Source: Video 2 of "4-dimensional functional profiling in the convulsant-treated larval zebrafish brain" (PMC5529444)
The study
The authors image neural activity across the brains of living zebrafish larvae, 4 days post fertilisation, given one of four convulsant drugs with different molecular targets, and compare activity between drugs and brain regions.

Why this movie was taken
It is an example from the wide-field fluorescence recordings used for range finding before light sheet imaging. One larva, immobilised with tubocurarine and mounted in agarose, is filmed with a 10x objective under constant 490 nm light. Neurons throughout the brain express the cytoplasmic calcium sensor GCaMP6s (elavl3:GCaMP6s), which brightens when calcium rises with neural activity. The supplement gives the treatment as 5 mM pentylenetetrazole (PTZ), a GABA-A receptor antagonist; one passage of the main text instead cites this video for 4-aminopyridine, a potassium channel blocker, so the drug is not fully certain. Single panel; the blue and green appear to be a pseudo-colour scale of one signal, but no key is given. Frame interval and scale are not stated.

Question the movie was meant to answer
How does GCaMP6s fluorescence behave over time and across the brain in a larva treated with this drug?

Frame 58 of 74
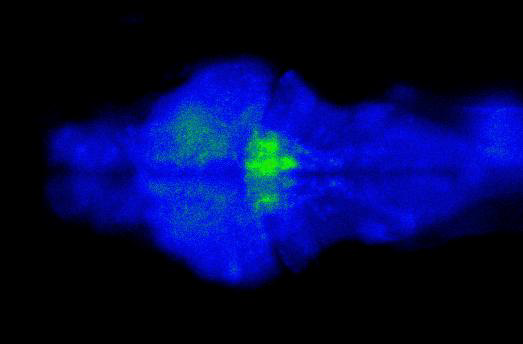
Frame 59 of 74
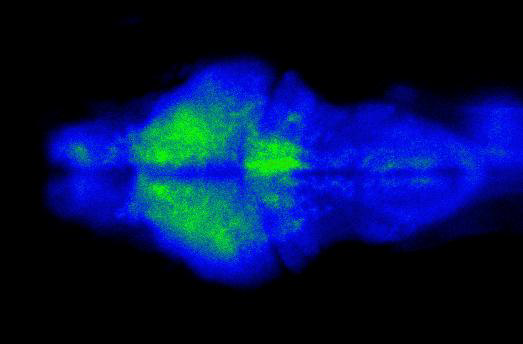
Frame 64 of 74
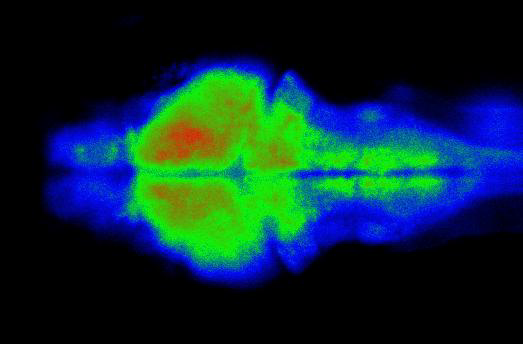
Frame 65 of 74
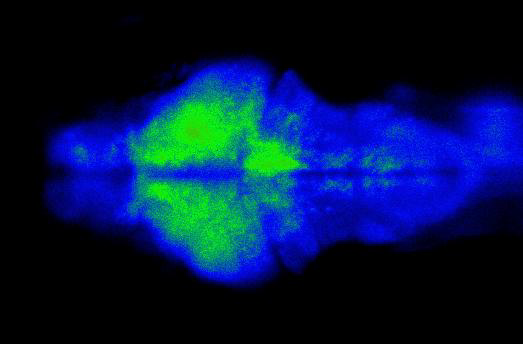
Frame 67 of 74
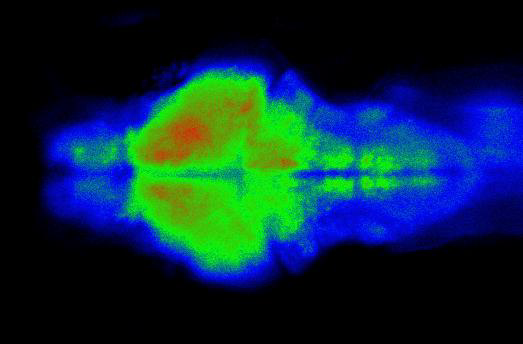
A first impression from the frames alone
The seizing brain twice falls into a reproducible trough in which only the junction stays bright, on both sides. Seen: at 58 and 61 the tecta, forebrain and hindbrain fall together to dim levels, with the forebrain looking darker than in frame 1, while the stronger-side junction cluster stays bright and a focus on the weaker side is visible again. At 59 the tecta and forebrain recover, so bleaching alone cannot explain the troughs. The pattern resembles the quiet state of frames 3, 13 and 15. Between 26 and 57, outside large discharges, the weaker-side focus is faint. Inference: the junction may be inhibited by, or reciprocal to, the active tectal network, or may help impose the trough. Frames 7 and 11, where the weaker-side focus and tecta are bright together, show that reciprocity is not absolute.

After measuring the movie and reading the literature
Post-seizure lull dims brain, junction much less
In one drug-treated fish larva the brain goes briefly quiet after large seizure discharges, a dip the authors already plotted, and a small patch where the midbrain meets the cerebellum dims much less than the rest, without see-sawing against it.

Three tests this claim needs could not be run: the recording at its original rate, a second PTZ fish, and cell identity. What follows is one larva sampled about once a minute.

The dimming is real. At frames 58 and 61 the tecta and forebrain fall by about 30% from neighbouring frames, hindbrain and lateral cerebellum by 21-26%, the stronger-side junction by 8%, and the weaker side not at all. The forebrain drops below its pre-drug level; the tecta return to theirs. The dips are about seven times early noise and reverse over the next one or two frames, so bleaching and focus do not explain them.

The state is not confined to two frames. Frames 42, 45 and 52 share it and 70 resembles it. Nor does the junction wholly escape: in 5 of 5 troughs its stronger side is lower than in all 13 interictal frames, and only one of three spots within it is roughly flat. It is less affected, not unaffected.

The supplement explains the troughs. Its PTZ traces dip after large discharges in forebrain, midbrain and hindbrain. Fixing the time axis on three discharges gives about 59 seconds per frame; all five remaining discharges fall just before, or at, a dim frame. In all, 6 of 8 discharges are followed by a dim frame. Frames 38 and 47 are exceptions, positions were read by eye, and the fitted trace ends 2.5 frames early. That the trace is this fish is inferred, also from the tail patch and lopsided junction. The same fit puts drug addition near frame 15-16, so frames 3 and 13 are undrugged baseline. Lulls after larval PTZ discharges are already described (PMC9139036).

The proposed reciprocity is not supported. Junction and tectum correlate positively in every epoch and in 3 of 3 other movies. Partial correlations are mixed, three of six lying near or below zero, so weak opposition hidden under shared drive is not excluded. Static labelling is not the whole answer, since the junction about doubles in large discharges, but a static part would make its fall look small. A slight rise of the weaker-side focus (p = 0.046, chosen afterwards) is within the shuffle null.

What remains is modest: a junction that takes a smaller part in the plotted undershoot. The paper's mean images show it bright under PTZ and strychnine but give it no trace. Sustained firing, slow calcium clearance, dense cell bodies and scattered light are all untested. Cell-resolved imaging at 1 Hz or faster through several undershoots, in several fish, would decide.

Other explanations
(1) Junction reciprocal to or inhibited by tectum, about 4%: against, detrended Spearman junction-tectum (stronger/weaker side) is +0.52/+0.72 early, +0.66/+0.67 in frames 20-36, +0.89/+0.71 late without large discharges. Partial correlations are mixed, -0.19 to +0.73; the three near or below zero (-0.09, -0.19, +0.13) neither establish nor exclude weak opposition after shared drive is removed. Lags are uninformative at about 1 min per frame. (2) Junction imposes the trough, about 3%: cannot be tested at this sampling. (3) Weaker-side focus genuinely rises in troughs, about 15%: 133-148 in 5 troughs vs 121-137 in 13 frames, p = 0.046, but the spot was chosen afterwards and the rising area is within the shuffle null (118 px; null 95th percentile 481). (4) Static labelling alone: against, the junction reaches about 300 in discharges and its stronger side rises from 126 pre-drug to 146-174 later; a static part is possible and would itself make the percentage fall look small. (5) Bleaching, focus or display artefact: against, since brightness returns within one to two frames, drift is small and the fall differs by region. (6) Selection: troughs were picked by tectal dimness, which favours a larger tectal fall, but forebrain, hindbrain and cerebellum, not used for picking, also fell 20-21%.

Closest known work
Nearest: PMC9139036 (passages opened), light-sheet GCaMP6s in PTZ larvae with ictal events followed by postictal periods of reduced activity. Same: lull after discharges. Differs: 15 mM PTZ; no less-affected tectal-cerebellar spot in the passages read. What is left as new is only that weaker participation of the junction, in one fish. PMC13550772 (passages opened): reduced spontaneous and evoked activity within an hour of PTZ seizures, hindbrain focus, longer timescale. PMC6424556 (passages opened): 1-2 synchronous events per min across all regions. PMC12227200 (passages opened): galanin and lower activity in seizure models. PMC6707163 (one passage): preictal recruitment of tectum and cerebellum. PMC5465210 (passages opened): caudal regions more active than telencephalon in PTZ.

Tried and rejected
Reciprocity (positive correlations); lag analysis (no usable lag at about 1 min per frame); active rise at the weaker-side focus (within shuffle null); bleaching and drift; repetition in other movies (not testable for PTZ). Frames 3 and 13 as a quiet state of the seizing brain: rejected, since the alignment places drug addition at about frame 15-16.

